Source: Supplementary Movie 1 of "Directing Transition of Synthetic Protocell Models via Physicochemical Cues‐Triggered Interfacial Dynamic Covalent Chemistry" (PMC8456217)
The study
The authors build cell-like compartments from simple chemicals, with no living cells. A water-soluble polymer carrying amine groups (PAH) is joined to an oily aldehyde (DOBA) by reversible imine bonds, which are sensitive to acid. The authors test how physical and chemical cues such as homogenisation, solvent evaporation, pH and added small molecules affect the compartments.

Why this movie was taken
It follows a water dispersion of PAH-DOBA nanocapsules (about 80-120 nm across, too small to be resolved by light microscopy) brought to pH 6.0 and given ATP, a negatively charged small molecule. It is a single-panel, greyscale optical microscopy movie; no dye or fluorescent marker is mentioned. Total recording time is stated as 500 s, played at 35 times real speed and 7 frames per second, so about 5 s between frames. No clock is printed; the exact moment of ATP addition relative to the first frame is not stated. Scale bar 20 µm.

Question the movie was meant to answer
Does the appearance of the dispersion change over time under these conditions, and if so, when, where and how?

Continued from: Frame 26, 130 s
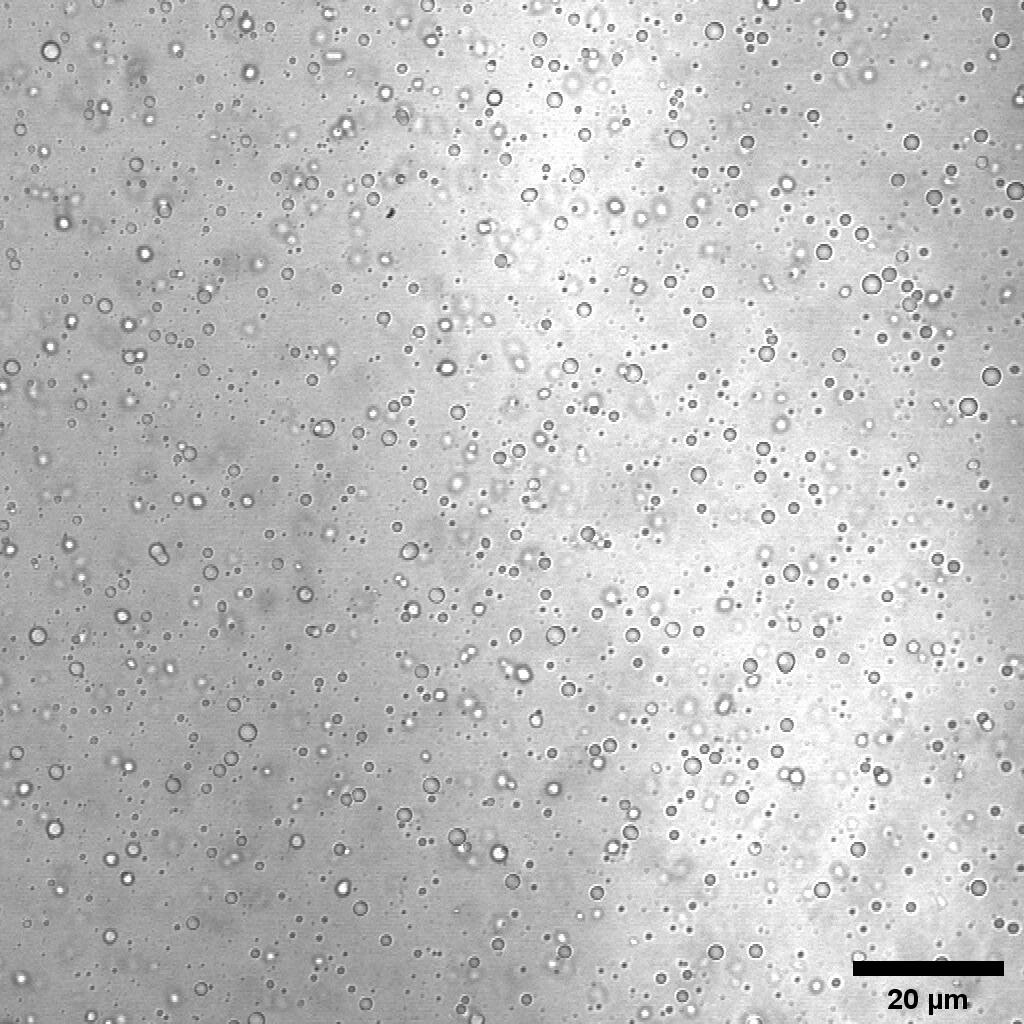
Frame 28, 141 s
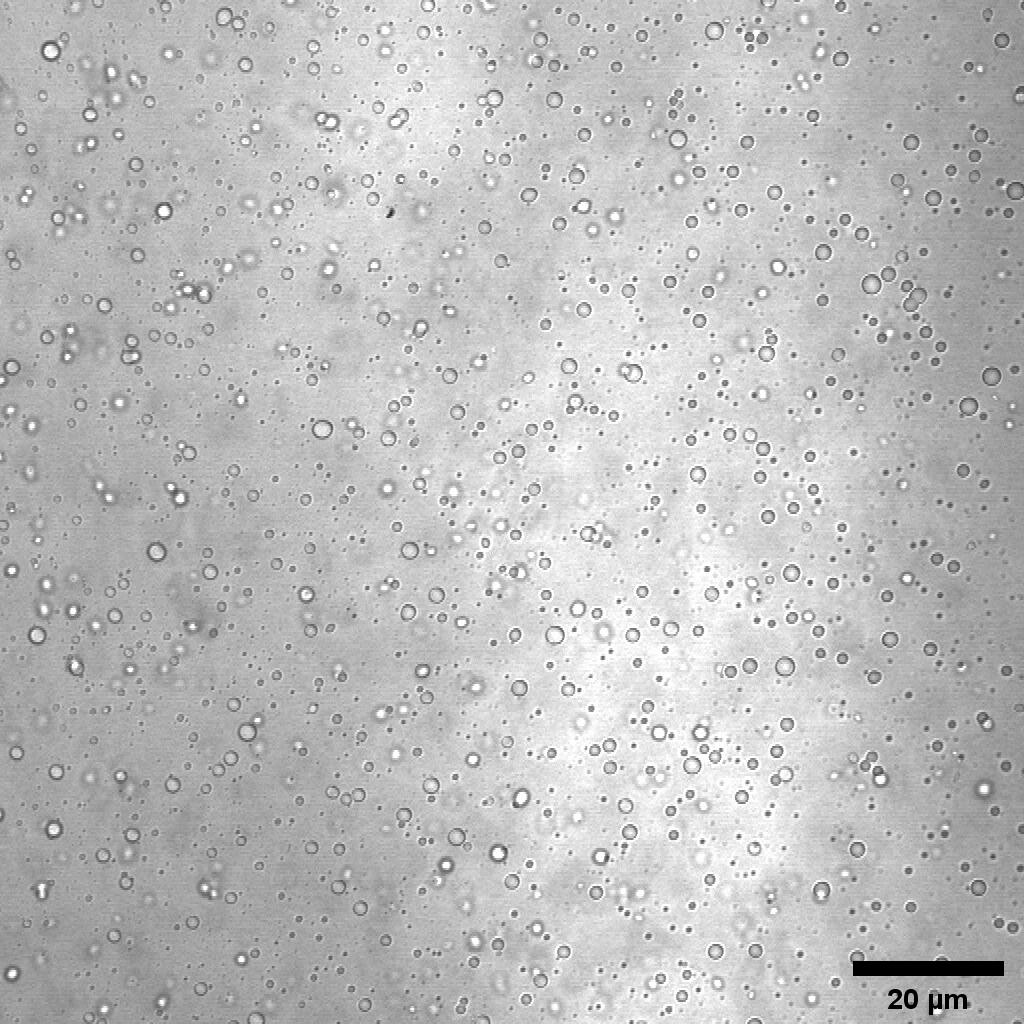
Coalescence is now a clear, repeated route of growth for the droplets at the glass. The peanut-shaped body from 130 s is a slightly oval droplet by 135 s and round by 141 s, between 2.5 and 3 µm across, so a neck had probably opened. An egg-shaped droplet and one with a small partner on its flank also round up by 135 s. Elsewhere the steps are separate: an attached droplet of about 1.5 µm gains an overlapping arrival at 135 s and is a single, larger droplet by 141 s. Rounding within about 5-10 s fits a fluid interior, with interfacial tension pulling the merged polymer-ATP phase into a sphere.

Not every close pair merges: one large droplet keeps its small neighbour throughout. A thin water film, charged surfaces or a difference in height could keep them apart.

Most unmerged attached droplets keep their size, while blurred ones still arrive, densest ahead of the bright band, which continues to advance.

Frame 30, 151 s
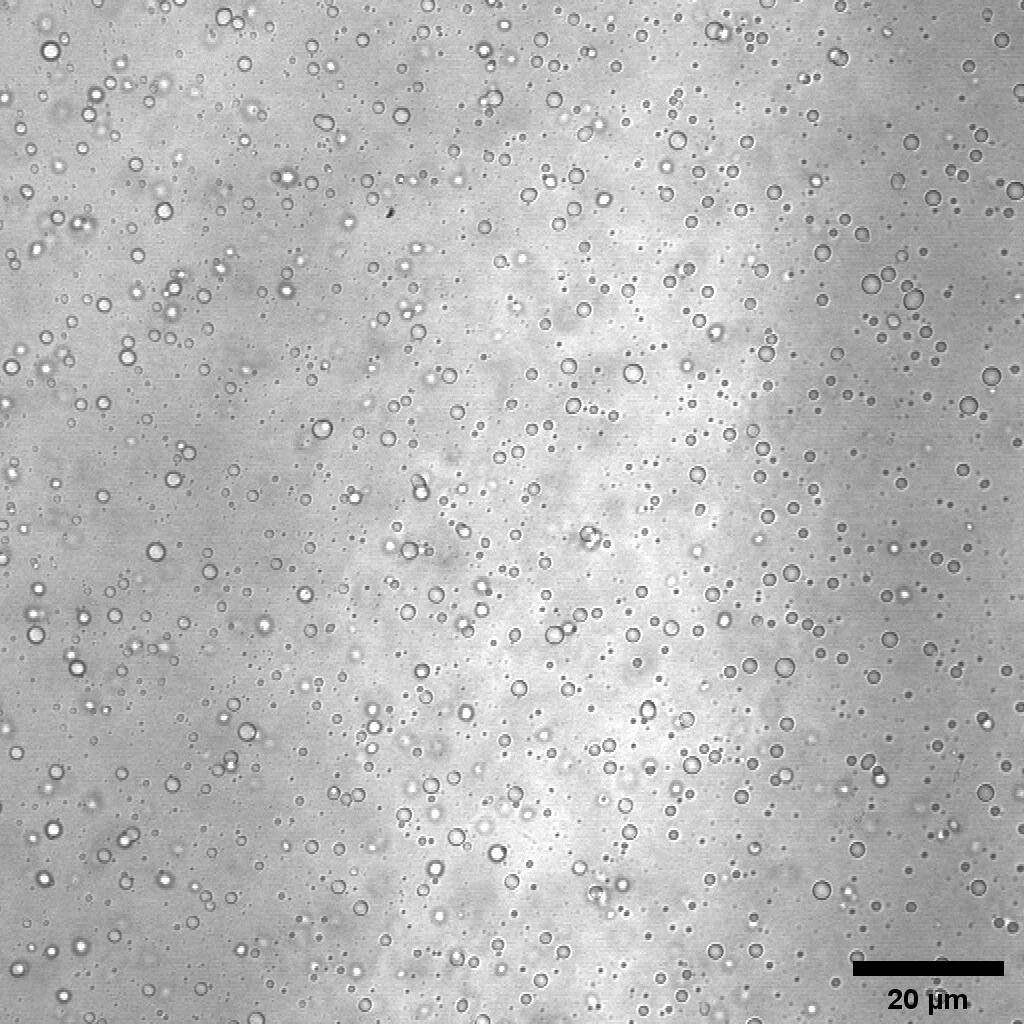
The polymer-ATP droplets keep coarsening at the glass by coalescence, fed by arrivals from the liquid. One sequence shows this linkage: a bright droplet drifts about 2 µm to reach a smaller attached one at 146 s, and by 151 s the two form a single egg-shaped body. Elsewhere, an overlapping pair becomes an elongated body at 146 s and a round droplet of about 2.5 µm by 151 s, while another large droplet absorbs the small partner on its flank. Each merger reduces interfacial area, the probable driving force.

Rounding is not equally fast everywhere. One small pair is already elongated at 146 s and remains so at 151 s, although similar or larger bodies have rounded within 5 s. Adhesion to the glass or incomplete merging probably holds it back; a stiffer interior is less likely. A cluster around one droplet also remains irregular, perhaps because several droplets overlap there.

Unmerged droplets barely change size, so steady uptake still looks minor. Behind the advancing band, where fewer blurred droplets remain, the population is comparatively stable.

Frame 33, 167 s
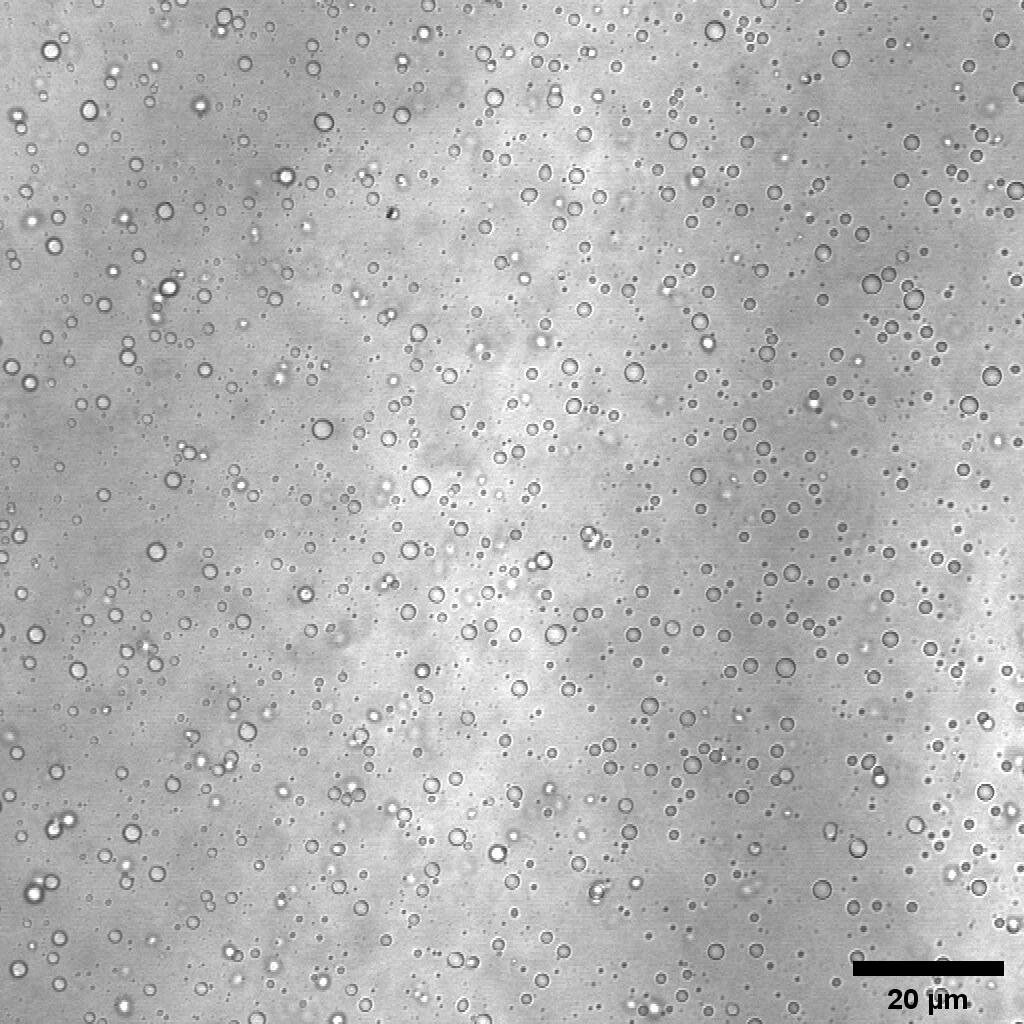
The polymer-ATP droplets keep coarsening by landing and coalescence, including behind the advancing band, where I had called the population comparatively stable. There, a bright droplet lands on an attached one of about 2 µm at 161 s, and by 167 s the two form one larger, slightly oval droplet. Close by, another bright blurred droplet settles into sharp focus at about 2.5 µm, while a small adjoining pair becomes a single elongated body.

Interfacial tension also finishes earlier mergers: an egg-shaped droplet at 151 s is round by 156 s, and two touching pairs elsewhere have each become one round droplet by 167 s. One small body nevertheless stays elongated throughout, and its overlapping neighbours stay distinct, so adhesion or height differences probably still hold some contacts back.

Untouched droplets hardly change size, so collision remains the main visible route of growth. A second bright zone now follows the dark one, which further favours refraction over local clearing.

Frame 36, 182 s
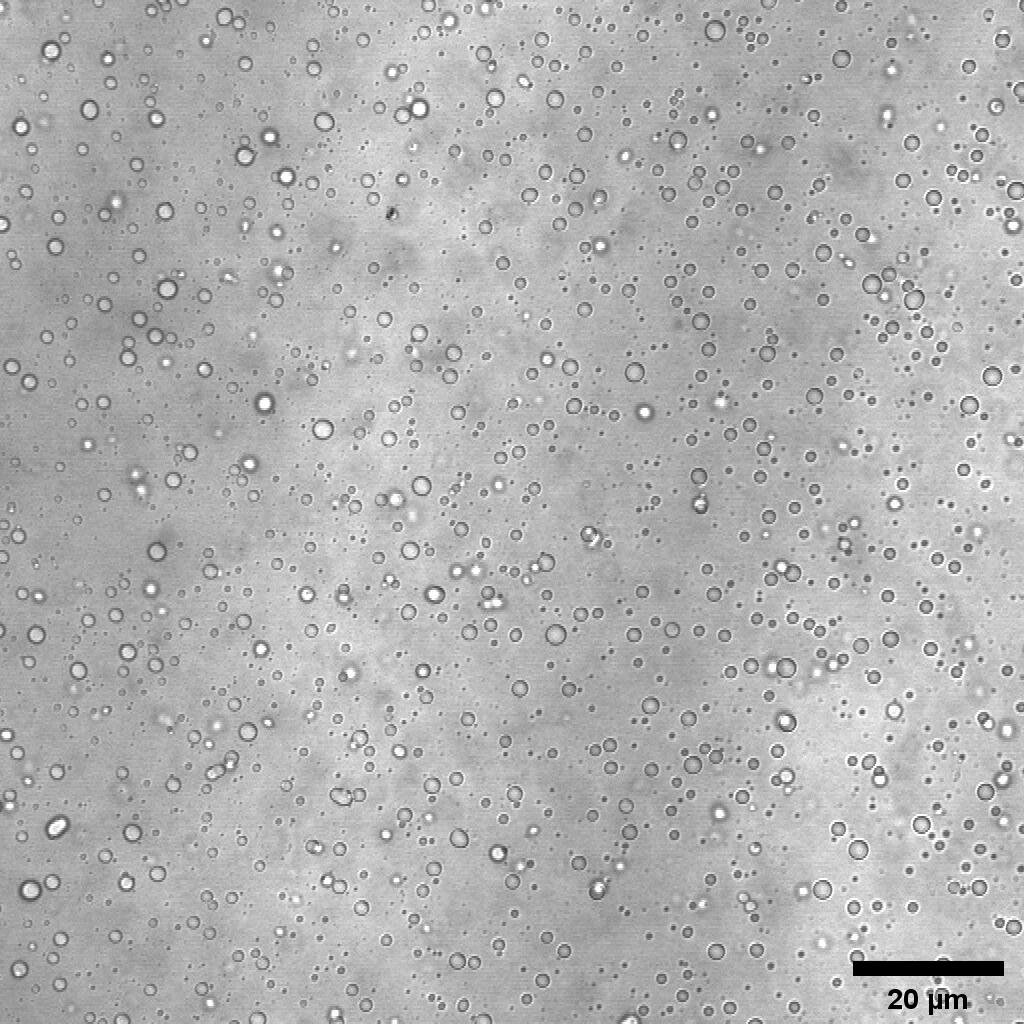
The polymer-ATP droplets keep landing and coalescing, and the liquid behind the first bright band is still supplying them. Few blurred droplets lay there at 167 s, but bright newcomers appear at 177 and 182 s, some beside or over attached droplets. The earlier sparseness was therefore not lasting clearance; flow or slower sinking from higher up probably replenished that layer.

Interfacial tension finishes two mergers there: the elongated body left by the adjoining pair and its oval neighbour are both round by 172 s. Elsewhere an adjoining pair becomes one oval body by 182 s. Two bright droplets that stay distinct until 177 s form a single elongated body by 182 s, so contact and rupture of the water film may take longer than rounding.

Another arrival overlaps an attached droplet at 177 s, and at 182 s a bright core sits inside one rim, either stacked or part-merged. An irregular cluster and a large-small pair persist unchanged, and untouched droplets still barely grow.

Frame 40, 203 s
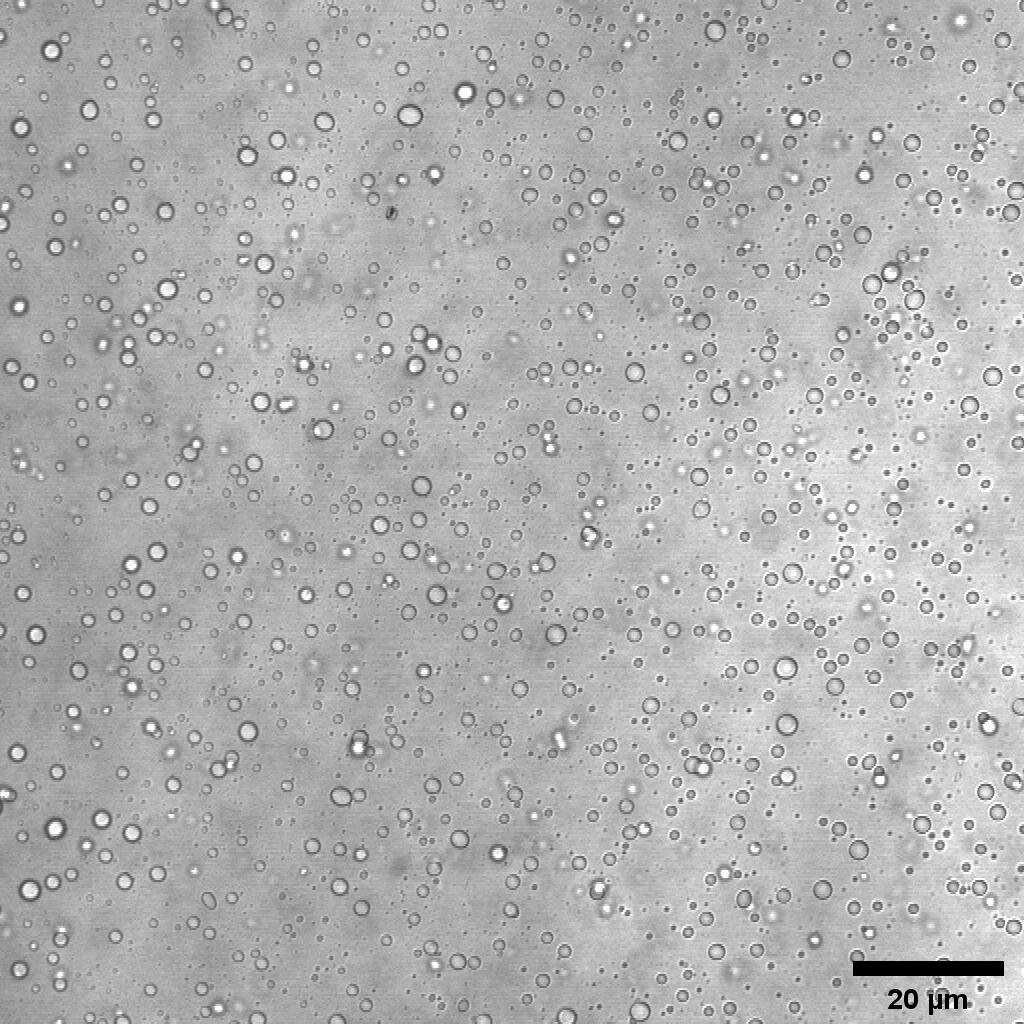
The polymer-ATP droplets continue to coarsen by landing and coalescence, and the largest now reach about 3 µm. The bright core seen inside one rim at 182 s proves to have been an incomplete merger or a stack that then fused, as it becomes one round droplet by 193 s. Just above it, an arrival overlaps a large attached droplet at 188 s, the pair is oval at 193 s, and it is essentially round by 198-203 s. The elongated body from 182 s also rounds up.

Two blurred droplets lying side by side at 188 s are replaced by one sharper droplet at 193 s, probably a merger above the glass.

Relaxation remains uneven: one merged body of about 3 µm is still oval 10 s after fusing, and an older oval and the irregular cluster persist. Contact-line pinning on the glass is the likeliest brake, since similar droplets elsewhere flow freely. Bright droplets still arrive across the field, so the suspended supply is not exhausted, while untouched droplets barely grow.

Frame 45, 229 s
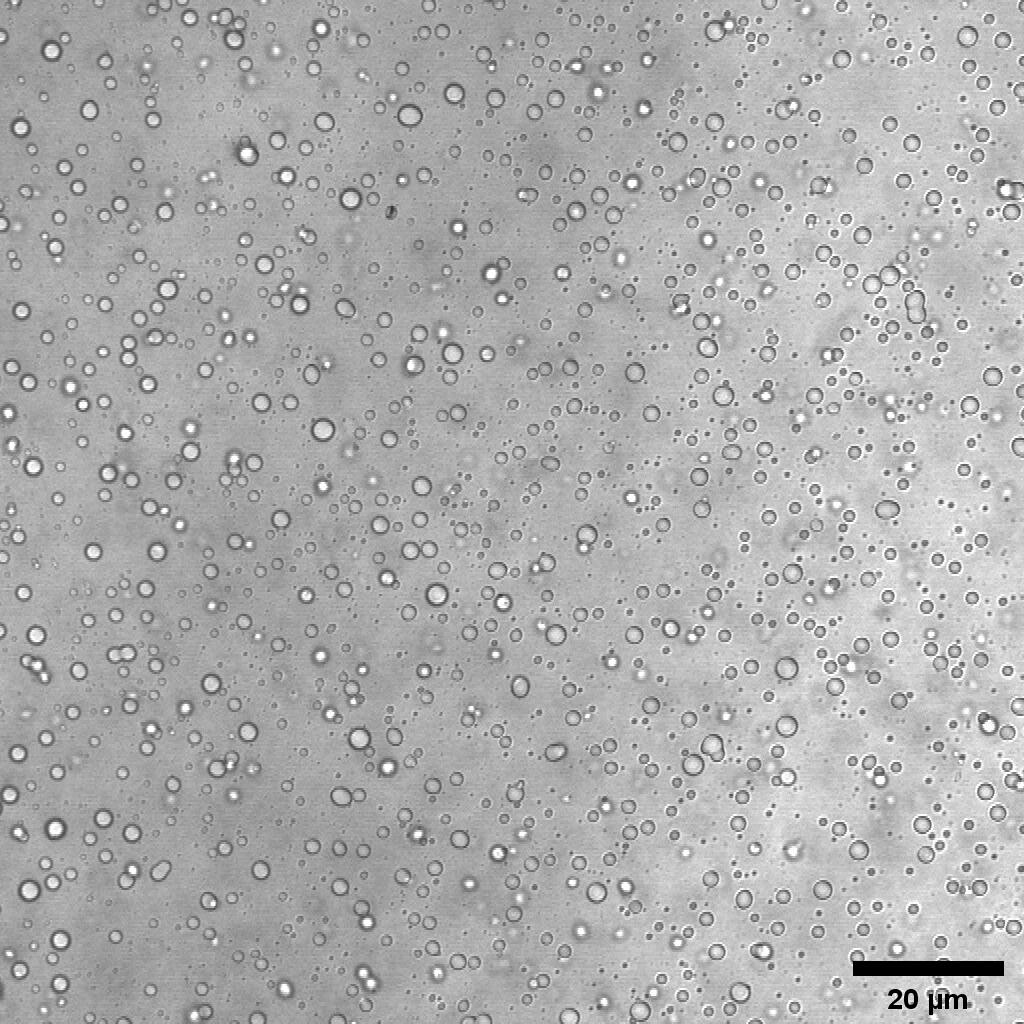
The polymer-ATP droplets keep coarsening, and the largest now exceed 3 µm. One attached droplet of nearly 3 µm overlaps an arrival at 208 s, is egg-shaped at 214 s and round by 219 s. An irregular cluster, part-fused at 214 s, also becomes a mostly round droplet with one small neighbour left.

Contact and fusion are separable steps. In one pair, a droplet lands beside an attached one by 219 s, stays distinct at 224 s, then joins it in a peanut shape by 229 s. Another pair goes from side-by-side at 219 s to peanut to oval by 229 s. Yet two large, nearly touching droplets remain separate throughout. The wait is probably set by drainage of the water film between them, with interfacial tension driving the quicker rounding.

Older ovals remain, consistent with pinning on the glass. Many submicrometre droplets survive beside larger ones, so ripening by molecular transfer through the water must be slow compared with merging.

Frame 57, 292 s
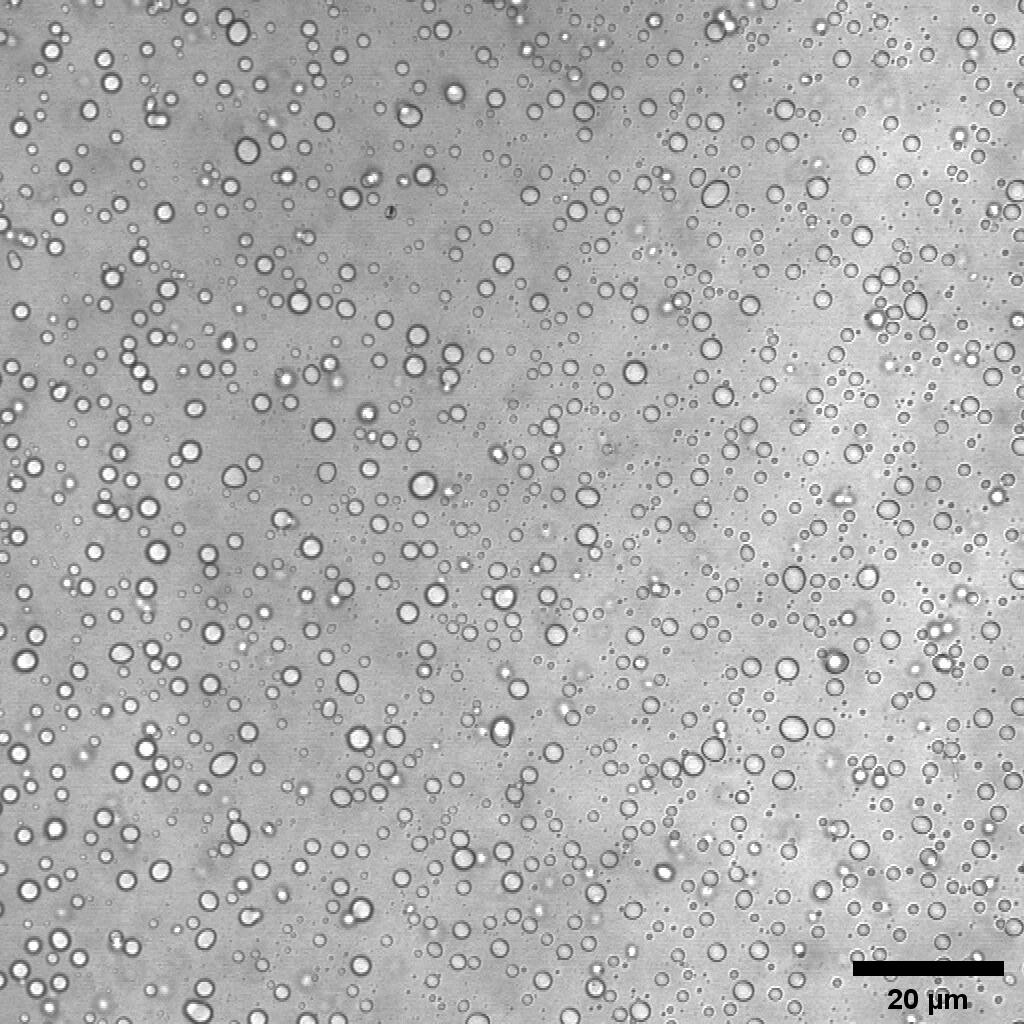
The polymer-ATP droplets keep coarsening by landing and coalescence, and the largest merged bodies now reach nearly 4 µm, but rounding has become slower. One large droplet gains a neighbour by 250 s, forms a peanut by 260 s and an oval by 271 s, yet is still slightly oval at 292 s. The peanut from 229 s is likewise an oval a minute later, whereas earlier mergers rounded in 5-10 s. Greater size should slow relaxation only in proportion, so drag and contact-line pinning on the glass probably add to it. Pinning is not permanent: two older ovals have become rounder by 292 s.

Contact still does not guarantee fusion. A third droplet lands beside a close pair at 260 s, and the three remain distinct for 30 s, whereas another large droplet joined by a small one at 271 s is egg-shaped by 281 s. Water-film drainage or small separations probably set these different waits. Untouched droplets still barely grow, and blurred arrivals continue.

